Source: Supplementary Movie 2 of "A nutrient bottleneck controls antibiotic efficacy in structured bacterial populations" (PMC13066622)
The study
The authors immobilise stationary-phase Escherichia coli in transparent granular hydrogel, let antibiotic and nutrient diffuse in from a cell-free reservoir, and image the cells by confocal microscopy to study antibiotic action in spatially structured populations.

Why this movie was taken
It is the condition with both drug and sugar. The reservoir initially holds 2048 µg/mL fosfomycin (about 250 times the minimum inhibitory concentration) and 0.22 mM glucose; the cell section starts at 10^8 CFU/mL with neither. A companion movie uses no glucose. Green is GFP made constitutively by the cells, reporting live cells with intact membranes; magenta is propidium iodide, a dead-cell indicator. The three stacked panels are biological replicates. The cell-free reservoir is the dark area at the left. Images are stitched from several fields; the matching figure uses maximum projections of three optical slices 50 µm apart. 37 °C. The printed clock runs from 0.5 to 24.5 h over 49 frames, about 0.5 h apart. Scale bar 1 mm.

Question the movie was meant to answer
What happens to the live-cell and dead-cell signals over time and across the population when antibiotic and glucose diffuse in together?

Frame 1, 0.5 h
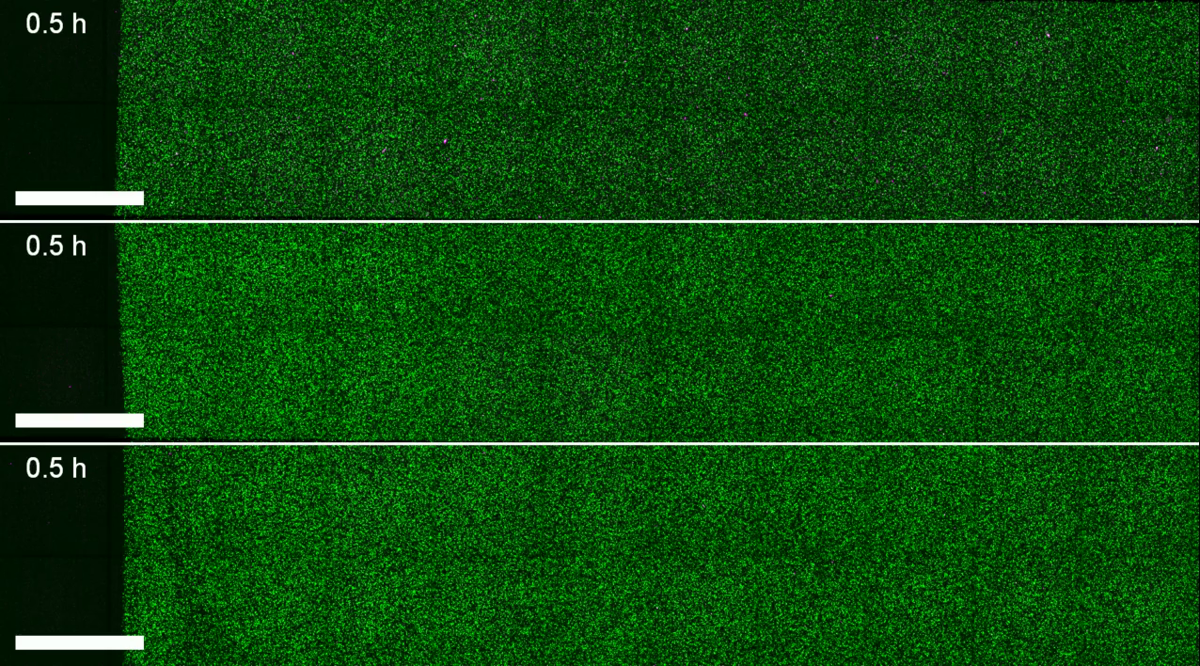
Each panel holds a population of *E. coli* trapped in a granular gel, with small solutes free to diffuse between the cells. These stationary-phase cells are starved, so they should be building little new cell wall. Fosfomycin enters *E. coli* through the sugar-phosphate transporters GlpT and UhpT and inactivates MurA, the first committed enzyme of peptidoglycan synthesis. Known work suggests it kills mainly when growth and wall remodelling continue without new precursors, until the envelope fails under turgor. Glucose could therefore make tolerant cells vulnerable by waking them. Cells nearest the reservoir meet it first and may consume it before it reaches deeper neighbours, whereas the drug is not expected to be depleted that way. The experiment asks whether death follows the drug, the sugar or both.

At 0.5 h the population is almost entirely intact: cells retain GFP from the reservoir edge to the far end, more than 8 mm away, and only scattered cells, most evident in the top replicate, take up propidium iodide. Diffusion has probably already carried some drug and glucose about a millimetre in, yet cells there look no different, so exposure has not yet caused visible lysis. Retained GFP shows intact membranes; because the protein is stable, it does not show active metabolism.

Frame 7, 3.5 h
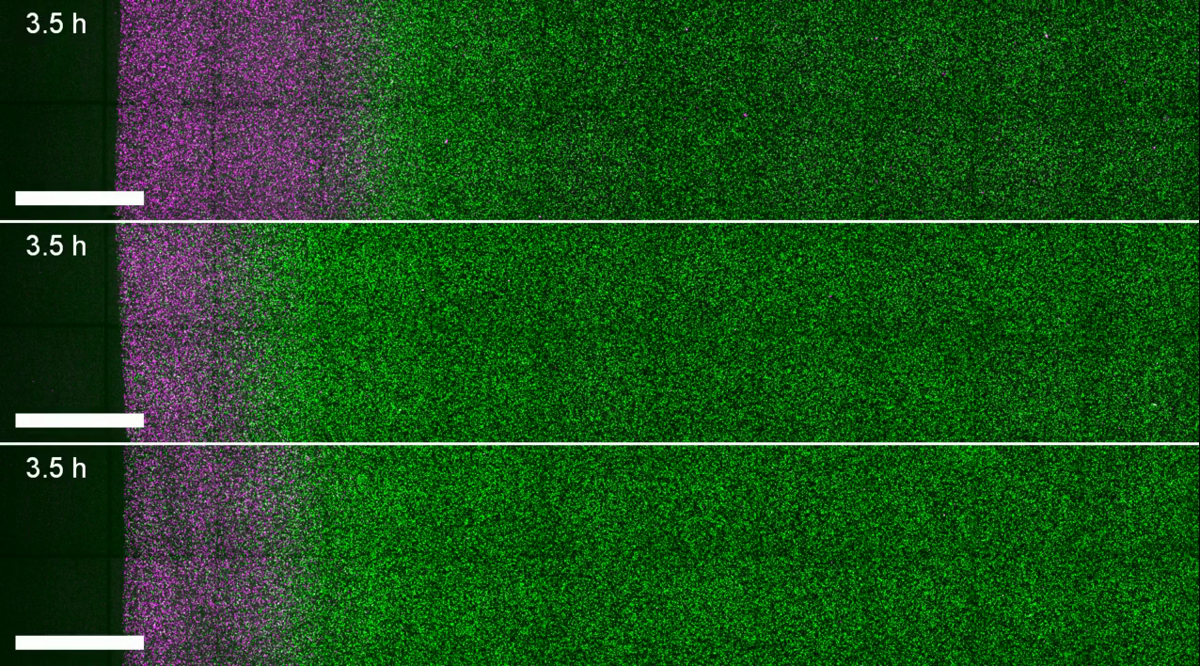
Fosfomycin is now killing the cells nearest the reservoir, and the delay suggests they had to wake first. Through 1.0 h they stayed intact; by 1.5 h scattered cells near the edge took up propidium iodide, and by 3.5 h most there had, while losing much of their GFP. From 2 h free GFP also brightens the cell-free reservoir, as expected if failing envelopes spill protein; it does not in the companion without glucose. A lag of about an hour fits glucose restarting growth while blocked MurA starves the wall of precursors, though the movie does not show growth or wall damage directly.

Death begins sparsely across a broad band, then fills in as its boundary sharpens and moves inward, reaching about 2 mm in the top replicate but only 1 to 1.3 mm in the others. Intact cells just ahead already carry slightly more GFP than deeper ones. Simple diffusion should carry this much drug above its MIC several millimetres deep, so cells beyond the front are probably drug-exposed but still starved, shielded by neighbours consuming the glucose. Slow killing at lower drug doses is less likely, because a companion population given eight times less drug has died to 1.3 to 1.4 mm by now, while the one without glucose shows no death.

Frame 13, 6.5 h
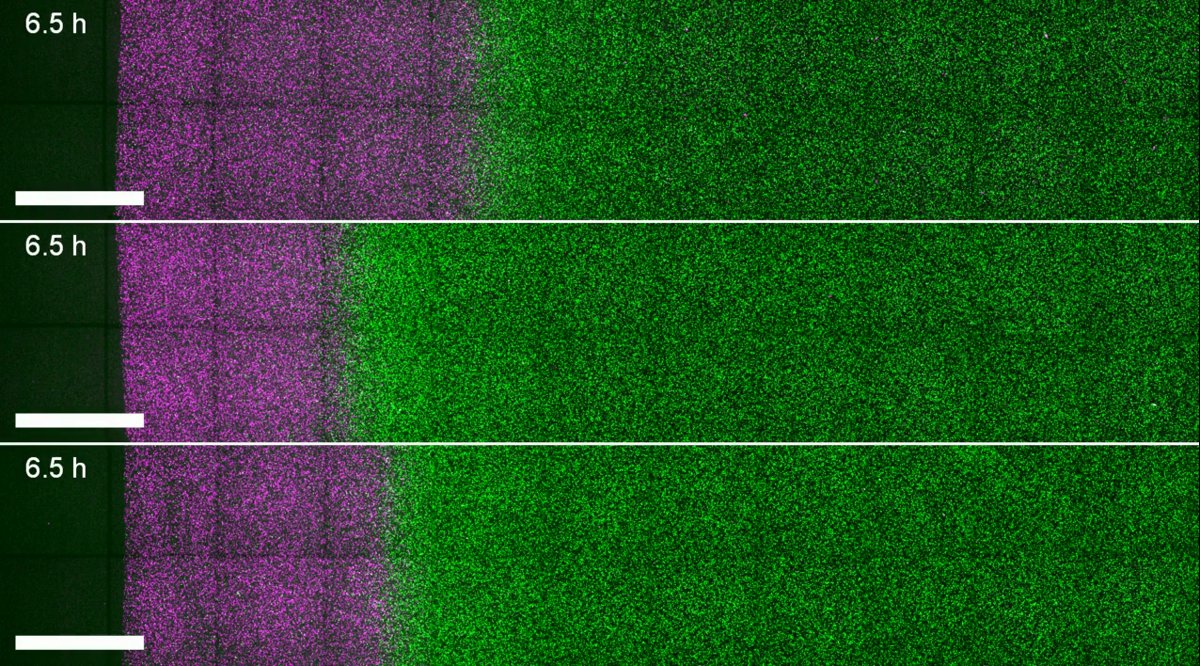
Killing is now a travelling front that probably feeds itself: cells woken by glucose die and stop consuming it, letting the sugar reach the next starved layer. Between 3.5 and 6.5 h the boundary advances about 0.75 to 0.9 mm in every replicate, nearly 0.3 mm/h, reaching about 2.8 mm in the top replicate, 1.8 mm in the middle and 2.1 mm in the bottom. Its mixed zone narrows as remaining intact cells lose GFP and propidium iodide fills the area behind.

Just ahead of the front, intact cells in all three replicates form a band of stronger GFP, about 1.4 to 1.5 times its starting level there, that moves inward with it. These cells have probably resumed protein synthesis or growth shortly before lysis, supporting the wake-then-die reading, although GFP alone cannot separate the two. Deeper cells gain much less, 15 to 20%, little more than the roughly 10% seen in starved cells of the no-glucose companion, so glucose has probably not reached them in quantity. A slow drug-dose effect fits poorly: with eight times less drug, a companion front has reached a similar 2.0 to 2.3 mm. No GFP-positive population reappears behind the front.

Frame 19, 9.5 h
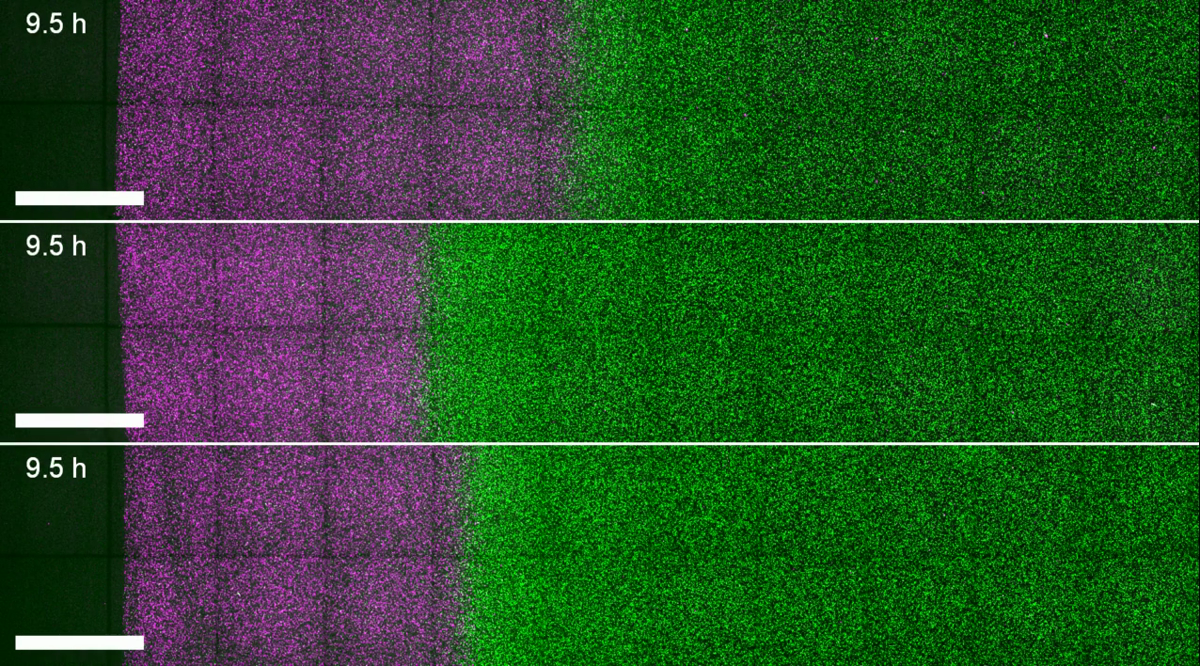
The front keeps waking and killing successive layers, but slightly more slowly, probably because glucose must now cross a longer stretch of dead cells. Between 6.5 and 9.5 h it advances about 0.55 to 0.7 mm in each replicate, near 0.2 mm/h, reaching about 3.5, 2.4 and 2.7 mm from top to bottom. A lengthening diffusion path predicts this slowing, though it would slow a purely drug-driven front too.

The GFP-bright band travels with the boundary in all three replicates and has strengthened to about 1.6 times its starting level. Successive layers therefore brighten before losing GFP and gaining propidium iodide, strengthening the wake-then-die reading. Cells deeper in show no comparable brightening or spreading death.

The top replicate leads the middle one by about 1.1 mm, most of it gained before 3.5 h but still growing slowly. A lower effective cell density, consuming less glucose, is one guess; a companion population ten times denser has died only about 0.2 to 0.3 mm deep by this stage, so density can matter greatly. Behind the front, no GFP-positive population returns, giving no sign of regrowth.

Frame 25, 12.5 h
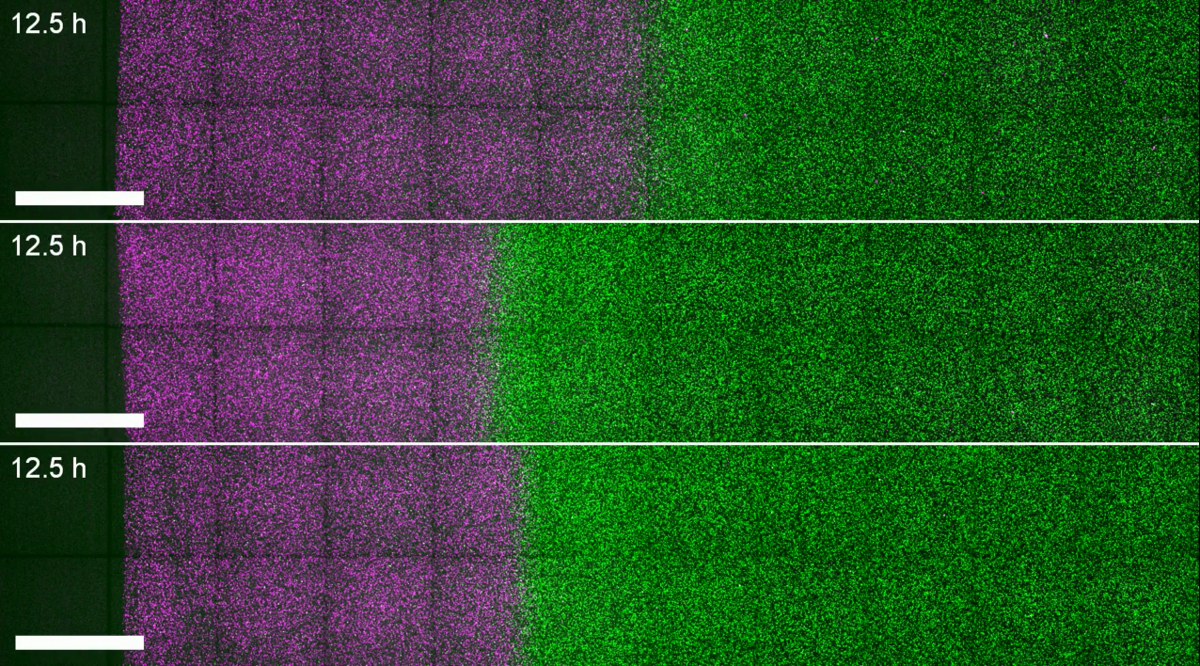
The killing front is still moving inward and gradually slowing, as expected if each new layer must wait for glucose to cross a longer stretch of dead cells. It advances about 0.5 to 0.6 mm in every replicate, just under 0.2 mm/h, to about 4.1, 2.9 and 3.1 mm from top to bottom. In the top replicate depth has grown roughly with the square root of time since 6.5 h, which fits diffusion-limited supply but does not identify the limiting solute.

The GFP-bright band is present in all three replicates, about 1.6 to 1.7 times its starting level at the front and fading over some 2 mm ahead, while the mixed zone of intact and dead cells is only 0.2 to 0.3 mm wide. At this speed, cells may stay brightened for several hours before lysing, probably because the first glucose to reach them is too scarce for rapid growth. Much of the gain fills the dark gaps between cells, which suggests longer or more numerous cells. Free GFP spilled by the dead may add some, but it should not stop as abruptly at the front as this signal does. Nutrients leaking from lysed neighbours could also feed this band. Deeper cells remain intact, and no GFP-positive population regrows behind the front.

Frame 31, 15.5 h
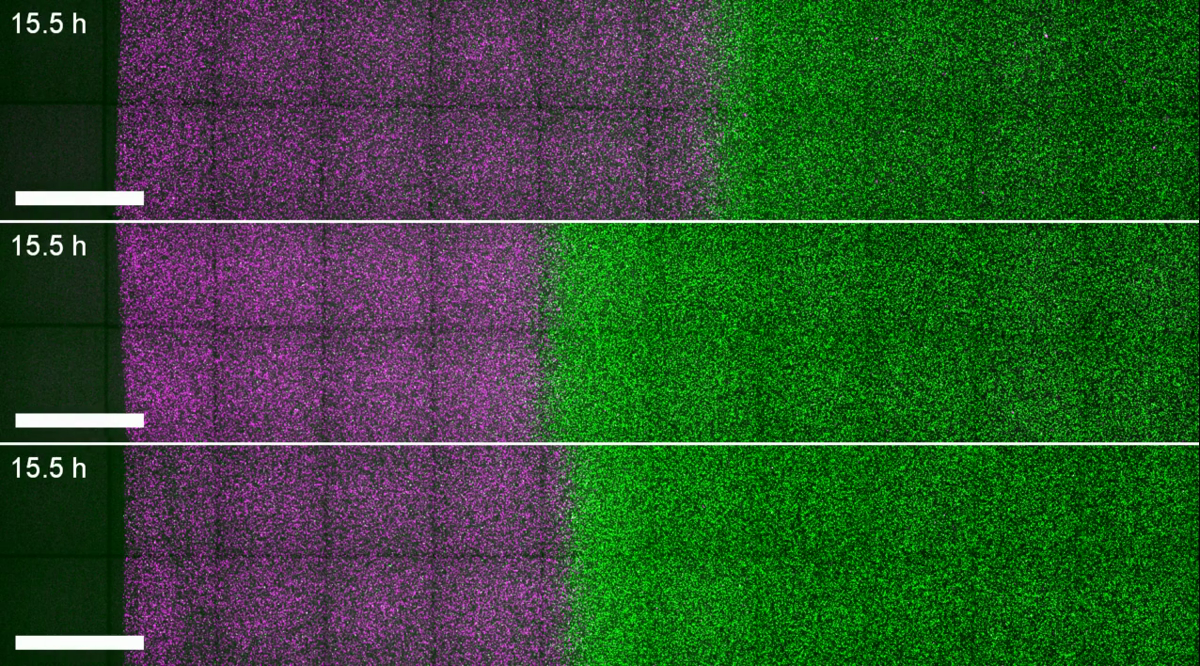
The killing front keeps waking and lysing new layers, but it still slows, as expected if glucose must cross ever more gel filled with dead cells. It advances about 0.55 mm in the top replicate and 0.35 to 0.4 mm in the others, to roughly 4.7, 3.4 and 3.5 mm, with no pause or jump.

The population just ahead at 12.5 h now shows its fate: the part of the GFP-bright band nearest the reservoir has lost GFP and gained propidium iodide, while cells farther inside the band remain intact. Brightening therefore precedes lysis by hours, and stronger GFP is not a sign of escape from the drug.

The top replicate's lead over the middle has grown to about 1.3 mm, so a lasting difference in glucose supply or consumption is plausible beside its early head start. The bottom population has meanwhile lost most of its early lead over the middle one, now only about 0.1 mm. Deeper cells remain intact, and no GFP-positive population regrows behind the front.

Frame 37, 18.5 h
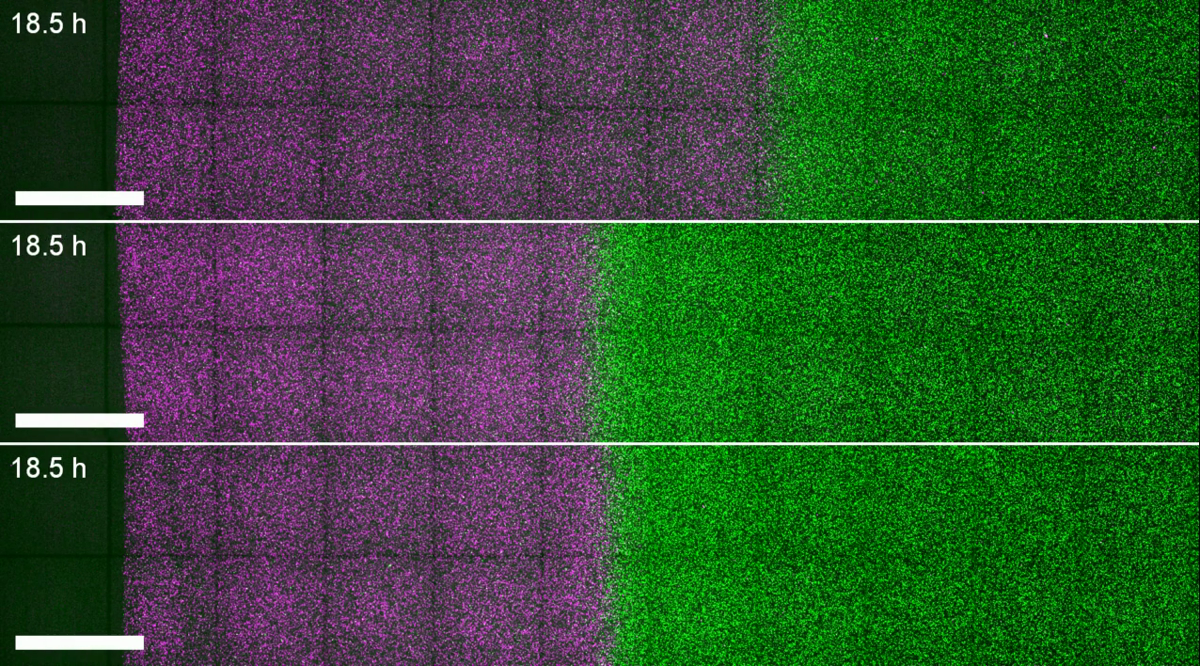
Glucose-driven killing probably still reaches new cells but keeps slowing: the front advances about 0.4 mm in the top replicate and 0.3 to 0.4 mm in the others, to roughly 5.1, 3.7 and 3.8 mm. That is 0.11 to 0.14 mm/h, less than half its early speed. The slowing stays close to a square root of time in all three populations if the clock starts late, by about an hour in the top and bottom replicates but about 2.5 h in the middle one. Death began near 1.5 h everywhere, so waking lag alone does not explain the middle replicate's slower start.

At the boundary, some spots carry both GFP and propidium iodide. These may be cells caught between envelope breach and protein loss, although the depth projection could overlay live and dead neighbours. Propidium iodide has weakened by roughly a tenth in the older dead layers of all three replicates, probably as DNA degrades or disperses from cell remains, though bleaching could contribute; GFP does not return, so this is not recovery. The GFP-bright band still leads the front, and deeper cells remain intact, probably still starved.

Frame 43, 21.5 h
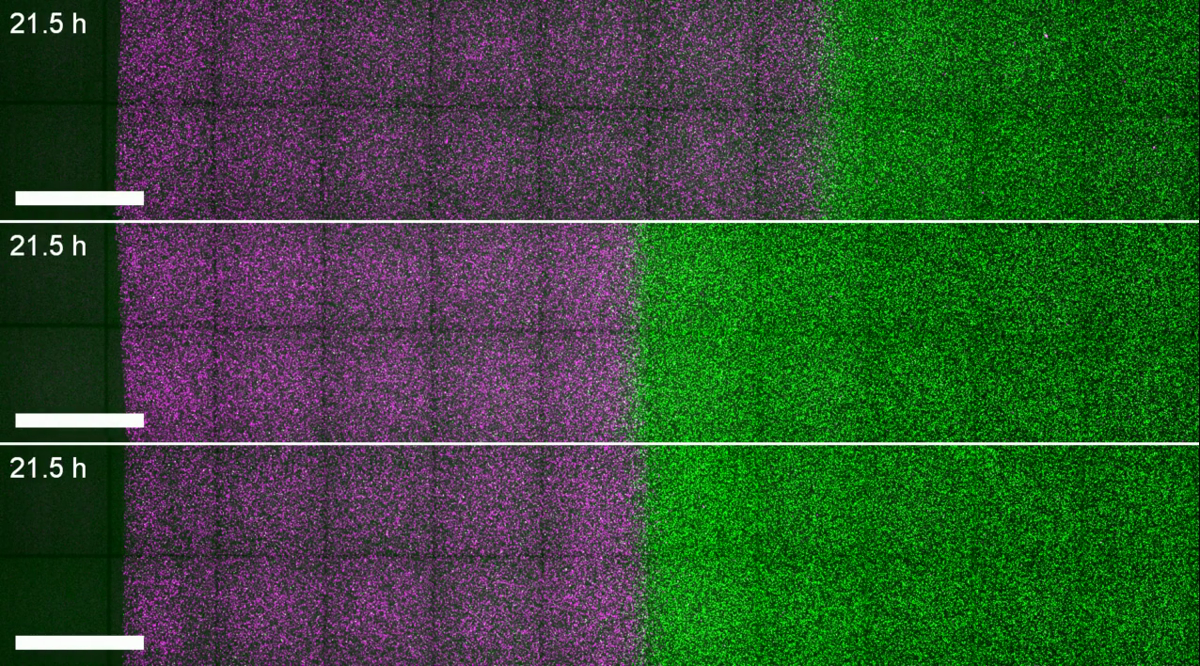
The front still recruits new layers of cells to die, at a pace that keeps fitting diffusion-limited supply. It advances by about 0.4 mm in the top replicate and 0.25 to 0.3 mm in the others, to roughly 5.5, 4.0 and 4.1 mm, close to the delayed square-root course.

The replicates do not keep fixed proportions. The top front, nearly twice as deep as the middle one at 3.5 h and about 1.4 times at 12.5 h, is now about 1.36 times as deep, although its lead in distance keeps growing. The bottom front, which began about a quarter deeper than the middle one, has now been almost caught. Early head starts therefore fade, while a lasting difference in consumption or supply still sets the top replicate apart; slightly fewer glucose-consuming cells there remain a guess.

In the bottom replicate, propidium iodide is strongest in the most recently killed cells and weaker in many older remains, consistent with gradual DNA loss. The reservoir-side part of the GFP-bright band has lysed, while cells beyond it still brighten without dying. Deeper cells remain intact, probably still starved, and no GFP-positive population regrows.

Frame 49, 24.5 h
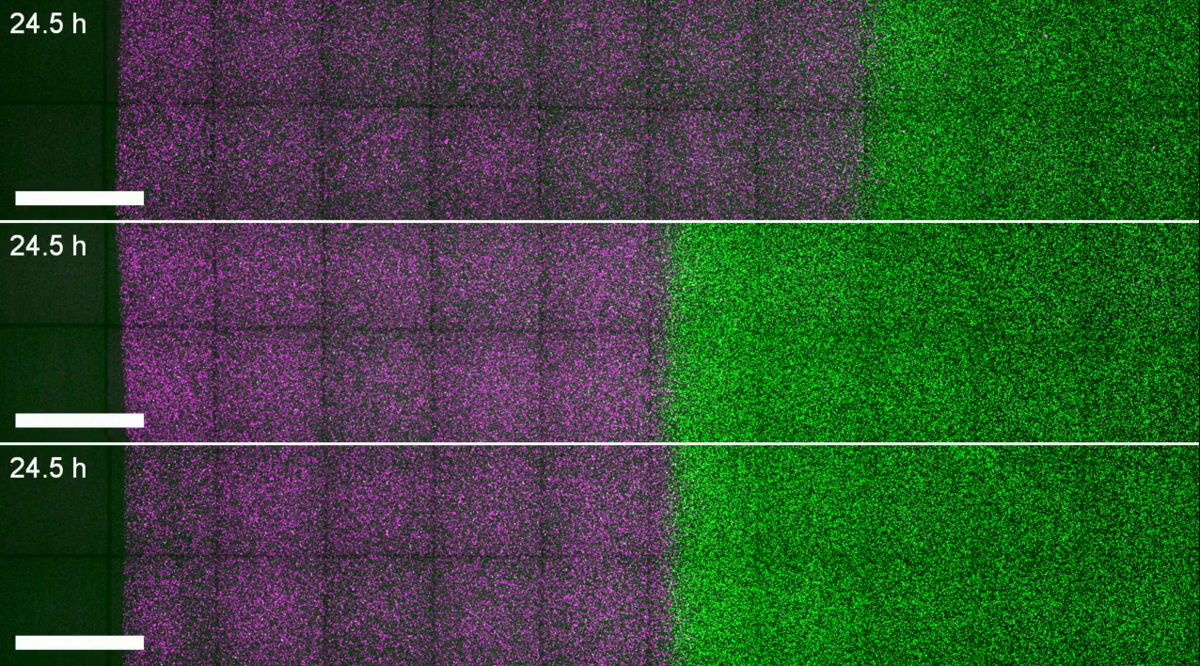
The population ends the movie split between layers killed by fosfomycin and deeper cells that are still intact, with glucose supply probably setting the border. The front advances only about 0.3 mm in the top replicate and 0.25 mm in the others, to roughly 5.8, 4.3 and 4.3 mm. It moves at about 0.1 mm/h, less than half its early speed, but has not stopped.

Freely diffusing fosfomycin should by now exceed its MIC throughout the view, so the deep GFP-positive cells are probably tolerant through starvation rather than unexposed. Glucose could diffuse as far if nobody ate it; the brightened cells just ahead of the front probably intercept it, then lyse in turn. The companion movies agree: without glucose the same drug leaves the population intact to 24.5 h, eight times less drug gives nearly the same final depth, ten times more glucose kills the whole view by 9.5 h, and ten times more cells hold the front to about 0.5 mm.

GFP signal several millimetres ahead has risen by about a third in the middle and bottom replicates, mostly between cells, so spilled GFP may contribute. No GFP-positive population regrows behind the front, although rare persisters could escape detection. Survival of the deep cells remains to be tested by regrowth after drug removal.

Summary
Glucose and fosfomycin diffuse together into starved *E. coli*. Probably, glucose wakes the cells nearest the reservoir, and growth with MurA blocked then makes their walls fail. At 0.5 h nearly all cells retain GFP. Scattered cells near the edge take up propidium iodide by 1.5 h; by 3.5 h most there have, and have lost much of their GFP, some of which appears free in the reservoir. A sharp killing front then travels inward, reaching about 2.8, 1.8 and 2.1 mm (top to bottom) at 6.5 h, 4.1, 2.9 and 3.1 mm at 12.5 h, and 5.8, 4.3 and 4.3 mm at 24.5 h. It slows from nearly 0.3 to 0.1 mm/h, close to a square root of time after a lag of one to two and a half hours, as expected for diffusion-limited supply. Cells just ahead of it brighten in GFP, then lyse. They probably consume glucose until they die, which would let it reach the next layer. Deeper cells stay intact, probably starved and tolerant, and no GFP-positive population regrows behind the front.

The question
Live-cell signal is replaced by dead-cell signal from the reservoir inward, behind a sharp, slowing front, while cells beyond it stay intact to the end. The movie answers this descriptive question clearly: 0.5 h shows the intact start, 3.5 and 6.5 h the front forming, and 12.5, 18.5 and 24.5 h its advance in all three replicates, though their final depths differ by about 1.5 mm. Alone it only partly answers why, because drug and sugar enter together. The companion movies supply the rest: without glucose the same drug causes no visible death in 24.5 h, ten times more glucose kills the whole view by 9.5 h, ten times more cells hold the front to about 0.5 mm, and eight times less drug hardly changes it. Glucose supply and consumption therefore set the front at these doses. Growth itself is not measured, and GFP retention shows intact membranes, not the ability to regrow.

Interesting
First, cells ahead of the front brighten for hours before dying, in every replicate, from about 1.2 to 1.3 times their starting GFP at 3.5 h to 1.7 times late, fading over some 2 mm. Much of the gain fills the gaps between cells, as if cells lengthen or multiply on scarce glucose or on nutrients from lysed neighbours; spilled GFP may add a little. I am confident of the brightening, moderately of its cause. A growth-rate reporter, cell-length measurements and a non-metabolisable sugar analogue would test it.

Second, replicates start unequally but partly converge. The top front falls from nearly twice to 1.34 times the depth of the middle one, and the bottom front loses its early lead of 0.3 mm completely. Small differences in early density or waking could give head starts that fade; I am sure of the depths, not of the cause. Counting live cells at the start of each replicate would test it.

Third, propidium iodide weakens by about a fifth in the oldest dead layers of all three replicates without GFP returning. DNA may be degrading or dispersing from the remains, but bleaching is possible, so confidence is low. Imaging less often and using a second DNA stain would help; plating gel from this zone would reveal hidden persisters.

